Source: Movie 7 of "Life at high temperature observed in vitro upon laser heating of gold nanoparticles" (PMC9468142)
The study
The authors heat a microscopic area of a sample by shining an 800 nm laser on a coverslip covered with gold nanoparticles, which absorb the light. They use this to watch heat-loving microbes under an ordinary microscope, while mapping temperature with quantitative phase imaging.

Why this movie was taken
It applies the method to Sulfolobus shibatae, an acid- and heat-loving archaeon with round cells about 1 µm across and an optimal temperature of 80 °C. No label or stain is used. The single panel is an optical thickness (OPD) image in nm (left colour bar; darker brown to black means optically thicker, which relates to dry mass). The coloured curves are lines of equal temperature, labelled in °C (right colour bar), hotter towards the lower left. Axis numbers appear to be pixels. 60x oil objective. The printed clock runs from 2 to 418 min, about 1 min per frame. Scale bar 5 µm.

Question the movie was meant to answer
What do the archaea in this field do over several hours of laser heating, and how does the amount of cell material change with time?

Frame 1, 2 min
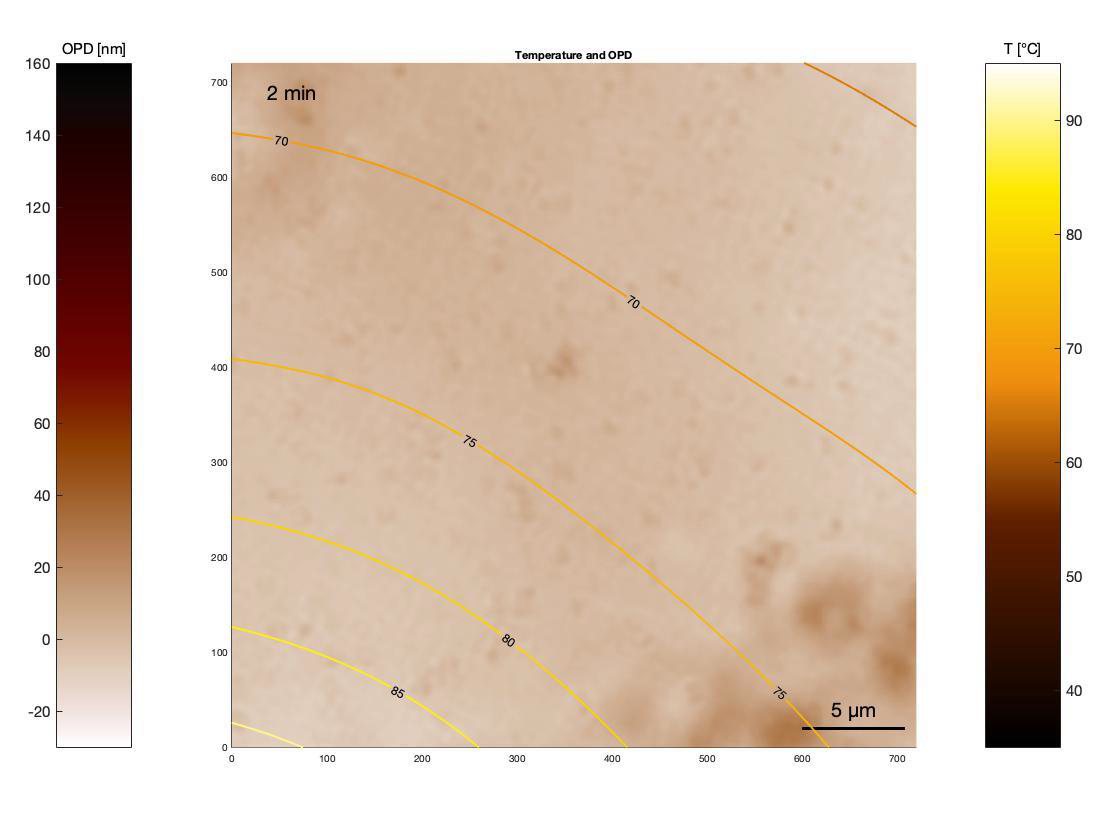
Sulfolobus shibatae is an archaeon that grows in hot acid, and its roughly 1 µm round cells have a protein S-layer instead of a rigid peptidoglycan wall. In Sulfolobus generally, membrane-spanning tetraether lipids limit proton leakage from the acid outside into a near-neutral cytoplasm, pili attach cells to surfaces, archaella drive swimming, and ESCRT-III-like proteins pinch cells in two. Growth should add dry mass and so optical thickness, whereas division only partitions it. Cells that swim in, settle or sink into focus would also add material, so a rise in mass alone will not prove growth.

The heating experiment asks whether these cells remain active and multiply across a steep thermal gradient. Within about 33 µm, the local temperature runs from the mid-60s to about 90 °C, and the 80 °C optimum crosses the hotter corner.

At 2 min the surface holds very little resolved cell material. One faint, irregular, micrometre-scale body lies between 70 and 75 °C, perhaps a cell or debris. The larger, diffuse masses near and on the cooler side of the 75 °C line are probably cells or clumps out of focus, so their thickness is a poor guide to mass. One frame cannot show viability, motility or growth; this is a sparse starting point.

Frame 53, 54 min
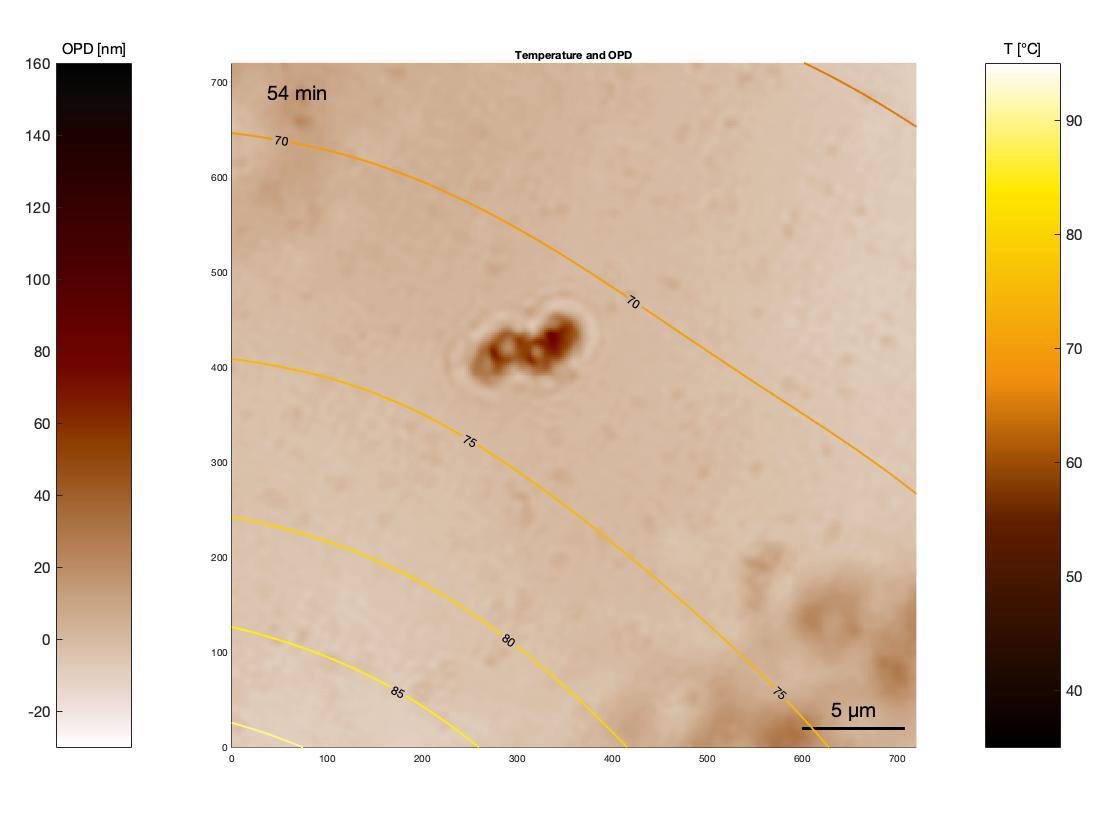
A small group of Sulfolobus cells lands on the surface in a single step and attaches there, at roughly 72-73 °C, somewhat below the optimum. The glass is still bare at 12 min and the group, about 3 µm wide, is complete at 13 min. Growth cannot do that, so the cells drifted, swam or sank in together. They landed beside the faint body seen earlier, which therefore looks less like their founder and more like debris or residue.

The group then holds its place until 47 min, perhaps anchored by pili, while its optical thickness summed over its area rises smoothly to about double. Growth is the simplest reading, but a doubling in about 35 min is far faster than Sulfolobus acidocaldarius in culture (3.7-8 h at 65-80 °C, PMC12016520), so cells settling into focus or joining unresolved may contribute.

At 48 min the group opens, and by 54 min it is a lobed chain about 5 µm long. The summed thickness barely changes as it opens, so stacked cells probably slid apart on the glass, possibly with daughters separating, though no division furrow is resolved. The blurred masses elsewhere hardly change.

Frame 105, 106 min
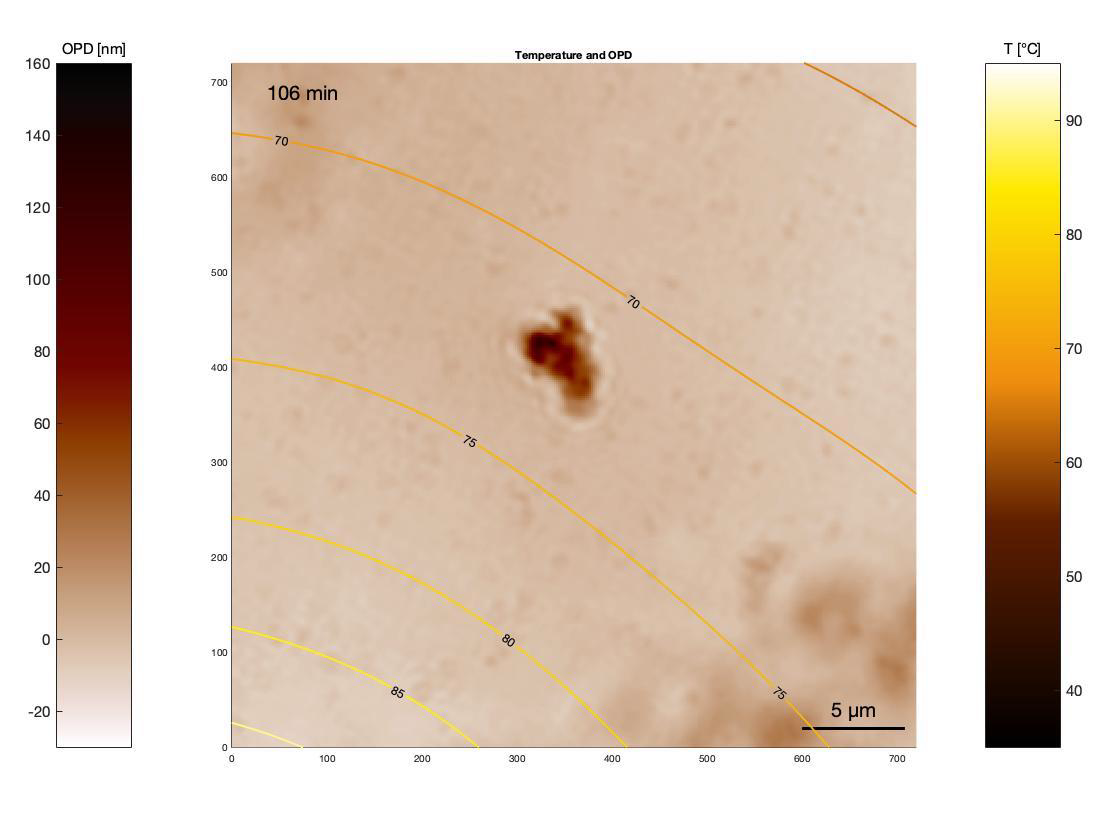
The Sulfolobus cluster loses cells within one minute and then gains material steadily. Between 57 and 58 min the chain's half farther from the 70 °C line disappears, taking about a third of the summed optical thickness, while the other half stays at about 72 °C. Its outermost lobe blurs at 57 min, as if it lost its grip first. The remainder did not thicken to match the loss, so those cells detached rather than restacked.

From 58 to 106 min what remains more than doubles its summed thickness, smoothly and with no step as large as a group landing. Adding dry mass by growth explains this best, although a doubling in about 40 min is several times faster than related cultures achieve (PMC12016520), so unresolved recruits may help.

Shape changes far more abruptly than mass. The cluster pivots into a new layout at 77 min, has three lobes by 80 min, and keeps that arrangement to 103 min while it thickens. At 104-105 min thinner lobes extend from opposite ends with little change in the total. These steps look like stacked cells sliding or turning on the glass, though a small newcomer around 77-80 min is possible. No division is resolved.

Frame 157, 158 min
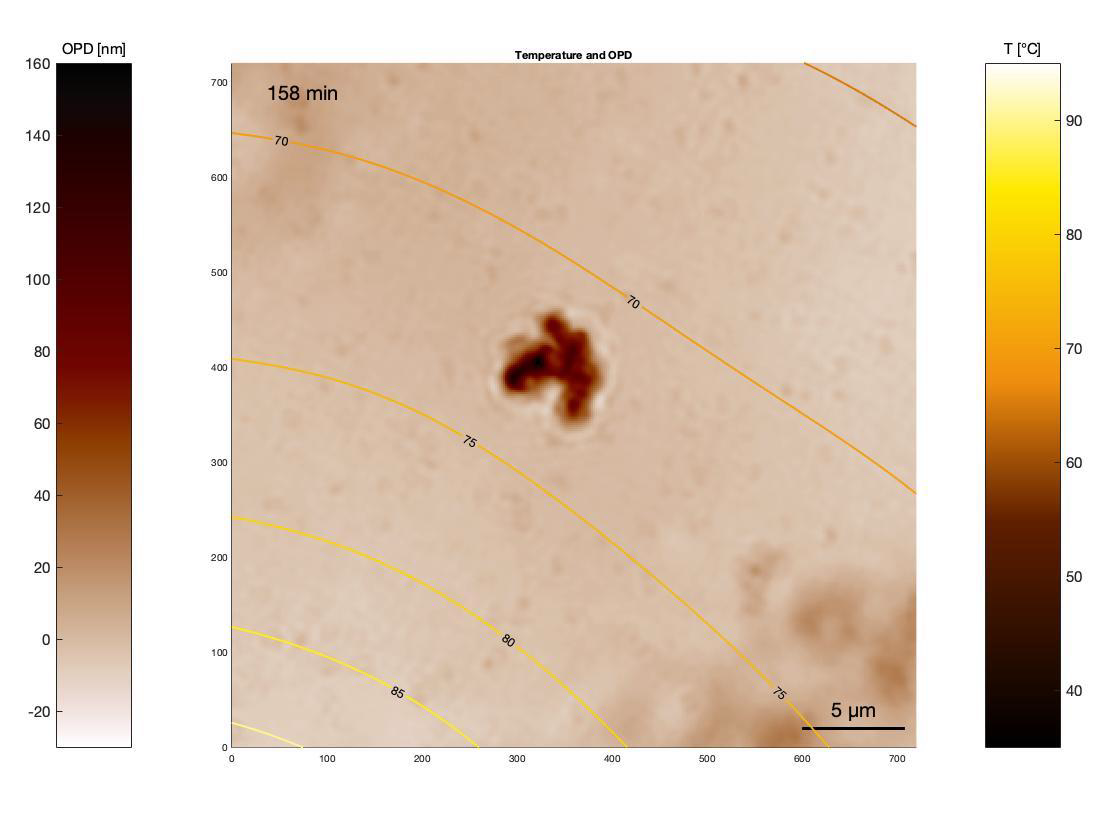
The Sulfolobus cluster keeps hold of the glass and keeps adding material, at an almost constant pace, while its cells rearrange in quick steps. Its optical thickness summed over its area rises by about three quarters between 107 and 158 min. The first quick step comes at 108 min, when the thickest lobe swings or unfolds toward the 75 °C line and thins. The total does not jump then, so stacked cells slid apart rather than new ones landing. By 115-123 min they form a side arm with a gap beside the main body.

From 123 to 149 min this layout largely persists while the summed thickness rises by about 30% and the footprint by only about 10%. Restacking would conserve the total, so dry mass has most likely increased. The surrounding out-of-focus masses stay steady, making a focus shift less likely, though cells joining unseen remain possible.

At 152 min the arm becomes abruptly more compact and thicker and the lobe nearest the 70 °C line shifts, again with little change in the total, so cells still pivot or restack. Daughters may be pushing neighbours aside, but no furrow is resolved.

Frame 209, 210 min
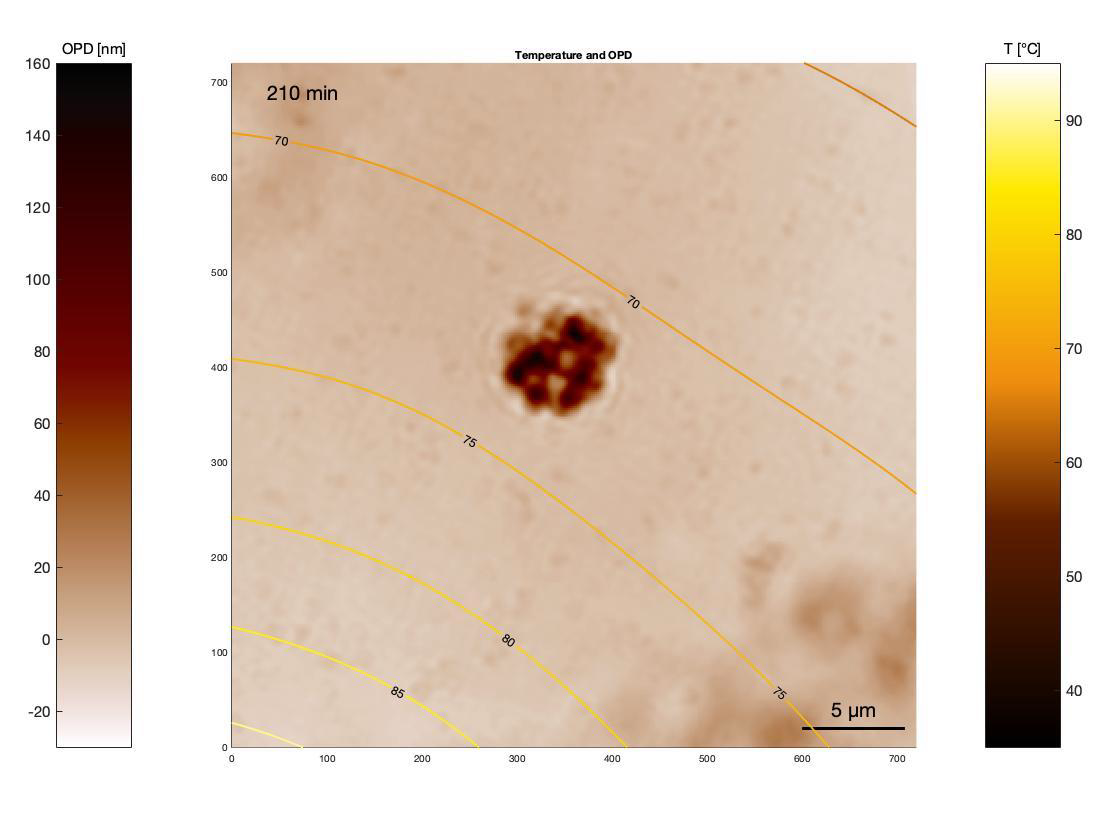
The Sulfolobus cluster unfolds into a rosette without a jump in material and then thickens in place, which strengthens the case for growth at about 72-73 °C. The fast step falls between 160 and 164 min: thinner lobes close the gap between the side arm and the lower end of the main body, while the main body itself thins. Summed optical thickness keeps climbing at its previous pace through the step, so stacked cells slid apart and bent round onto free glass; a landing of several cells would have shown as a jump.

From 175 to 210 min the rosette, about 6 µm across, keeps roughly its outline and its small internal gaps, yet the lobes on the side nearest the 75 °C line and the one nearest the 70 °C line thicken. Its summed thickness rises by about 20% while its area grows by only about 7%, and the distant blurred masses stay steady, so dry mass has most likely been added. Small, thin lobes also appear at the cooler edge by 191 min, perhaps daughters pushed outward or new arrivals. More roughly cell-sized lobes are now distinguishable, consistent with proliferation, but no division is resolved.

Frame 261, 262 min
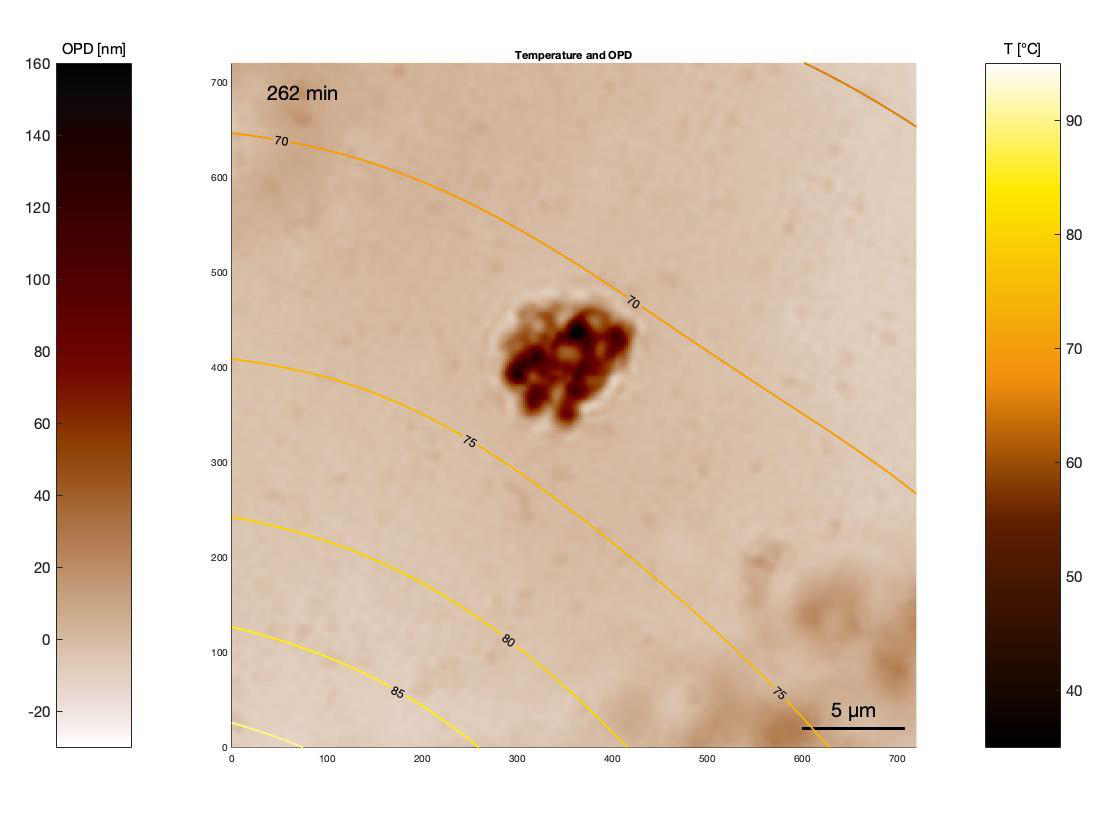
The Sulfolobus cluster gains material more slowly now and spreads onto free glass: its summed optical thickness rises by about a fifth while its area grows by about a quarter. The interval opens with a small setback. At 214 min the lobes facing the 75 °C line shift, the gap between them widens and the total dips by about 5%; one minute later a blurred body hangs over the glass about 5 µm away. A cell may have let go, but the link is a guess. By 236 min the gap has largely filled again.

At 245 min a lobe extends toward the 70 °C line, by about 252 min a narrow lobe projects the opposite way, and at about 260 min the thin lobes on the cooler edge broaden. The total does not jump at the 245 min step, so cells slid outward, probably displaced by growing neighbours. By 262 min the cluster spans about 7 µm.

Recruitment remains an alternative for part of the gain. A blurred body about 2 µm wide, probably a suspended cell or clump, lies just across the 70 °C line only at 245 min, the same minute the extension appears, but nothing shows that it joined. No division furrow is resolved.

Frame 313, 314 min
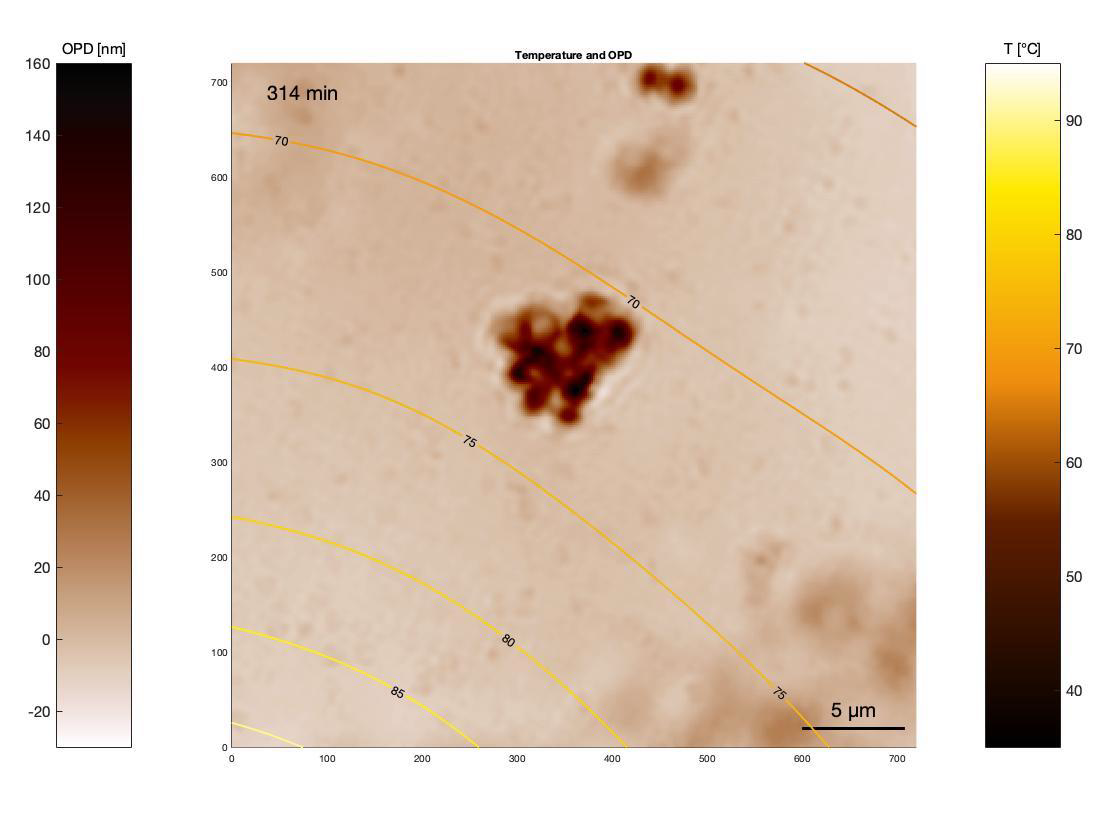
The Sulfolobus cluster stays anchored and keeps gaining material until about 288 min, then slows as its cooler edge begins to shift constantly. Up to 288 min its outline barely changes, the gaps between inner lobes partly fill and its summed optical thickness rises by about 13%, consistent with growth in place. At 291-294 min a notch opens in the thin rim facing the 70 °C line; it partly closes at 297 min and reopens from 298 min. The total falls by only about 2% as it first opens, so rim cells mostly moved or were drawn into thicker neighbours rather than leaving. By 314 min lobes flank the notch and the cluster is about 7 µm wide, with only about 5% more material than at 288 min.

Recruitment from the liquid now becomes clear. Farther out, at roughly 66-67 °C, two sharply focused, cell-sized bodies appear together at 303 min and stay, so they have probably attached. They arrived within a minute, too quickly to have grown there, and their pairing does not prove division. Blurred bodies pass at 279, 308, 311 and 313 min, and at 314 min a clump hangs near the outer pair; suspended cells or clumps are becoming common above the glass.

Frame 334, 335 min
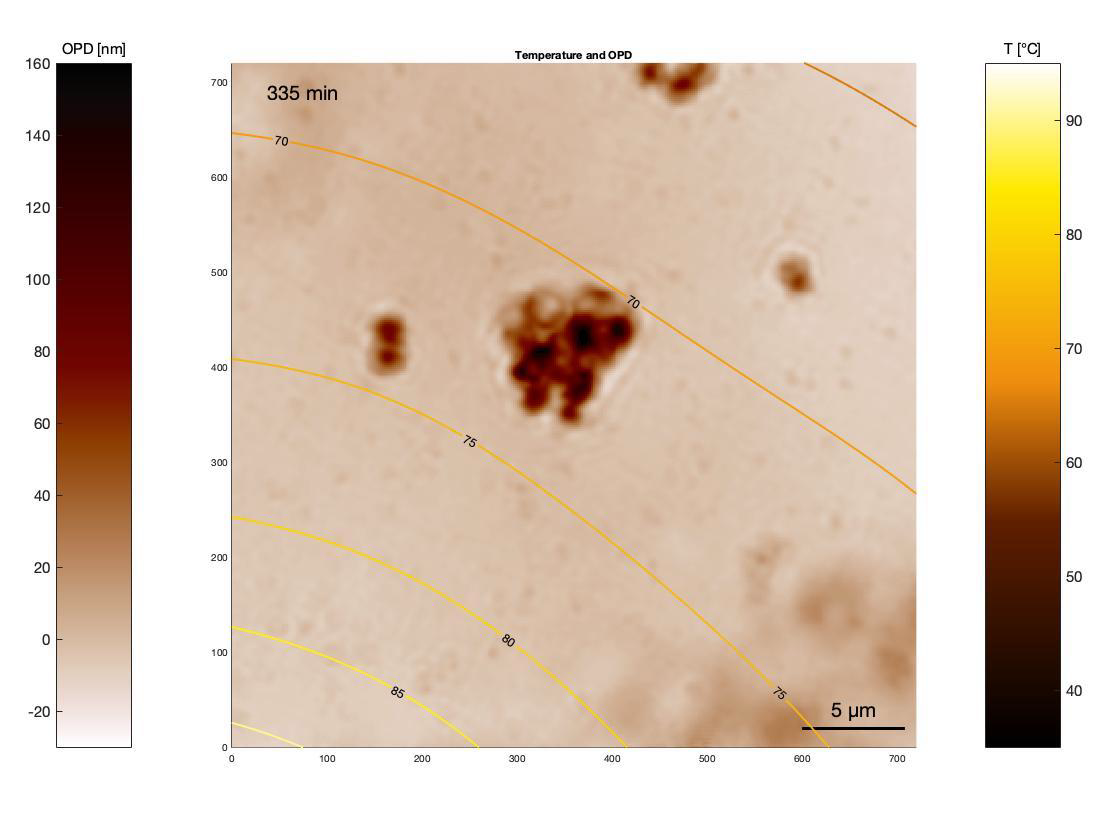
Recruitment from the liquid is now supplying new attached Sulfolobus faster than any growth could, while the main cluster stops gaining. A blurred clump lies over the cluster's cooler rim at 315 min and another, or the same one, on its other side at 318 min; none is visible by 320 min, so these were suspended and mobile, though drift and swimming look alike here. A small body comes into focus at about 68 °C at 322 min, and a two-lobed one at about 74 °C at 329 min. Both stay put, so they have probably attached. The second may be one of the blurred bodies seen nearby at 326-328 min, including one beside the cluster rim. Its two lobes could be paired or dividing cells, but they arrived already joined.

The outer pair opens into a lobed arc between 334 and 335 min with no gain in the material in view, so its cells probably pivoted, although the field edge cuts them off. The main cluster keeps its thick core while its cooler rim spreads into thin, looped lobes by 335 min. Its summed optical thickness stays level, more like sliding or loosely joined cells than growth. Total cell material in the field now mixes landing with growth.

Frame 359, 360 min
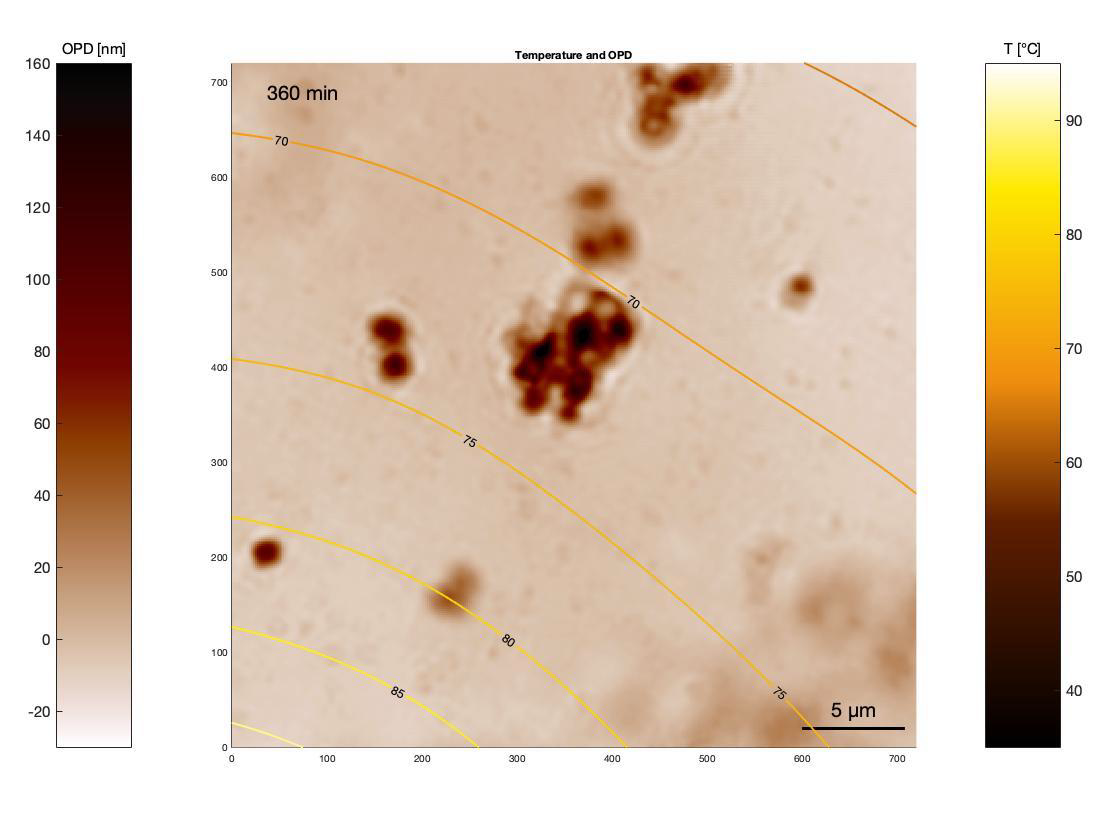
Attached Sulfolobus at about 74 °C gains material steadily, while a cell that lands in the optimal zone does not. The pair at about 74 °C tilts and its lobes move from roughly 1.1 to 1.8 µm apart, still touching, as its optical thickness summed over its area rises by nearly half between 336 and 360 min. Settling flat or into focus would redistribute that total, not raise it, so dry mass has probably been added. The rate, a doubling in about 40 min, is still several times faster than related cultures (PMC12016520). Dividing daughters could separate this way.

A two-part body arrives at about 81-82 °C at 336 min. One part is gone by 341 min, while the sharp, compact cell stays to 360 min with no measurable gain. A single landing is no evidence that cells seek the heat.

Losses continue too. At 336 min the main cluster sheds much of its looped rim, about a tenth of its material, while its thick core holds; afterwards it stays level. Between 349 and 350 min the body near 68 °C loses half its material, as if one cell detached, and the rest then grows. The outer group gains lobes at 355 min, with a jump in material that points to arrivals or cells shifting in from beyond the field. Blurred bodies near 69 and 80 °C at 360 min are probably suspended cells.

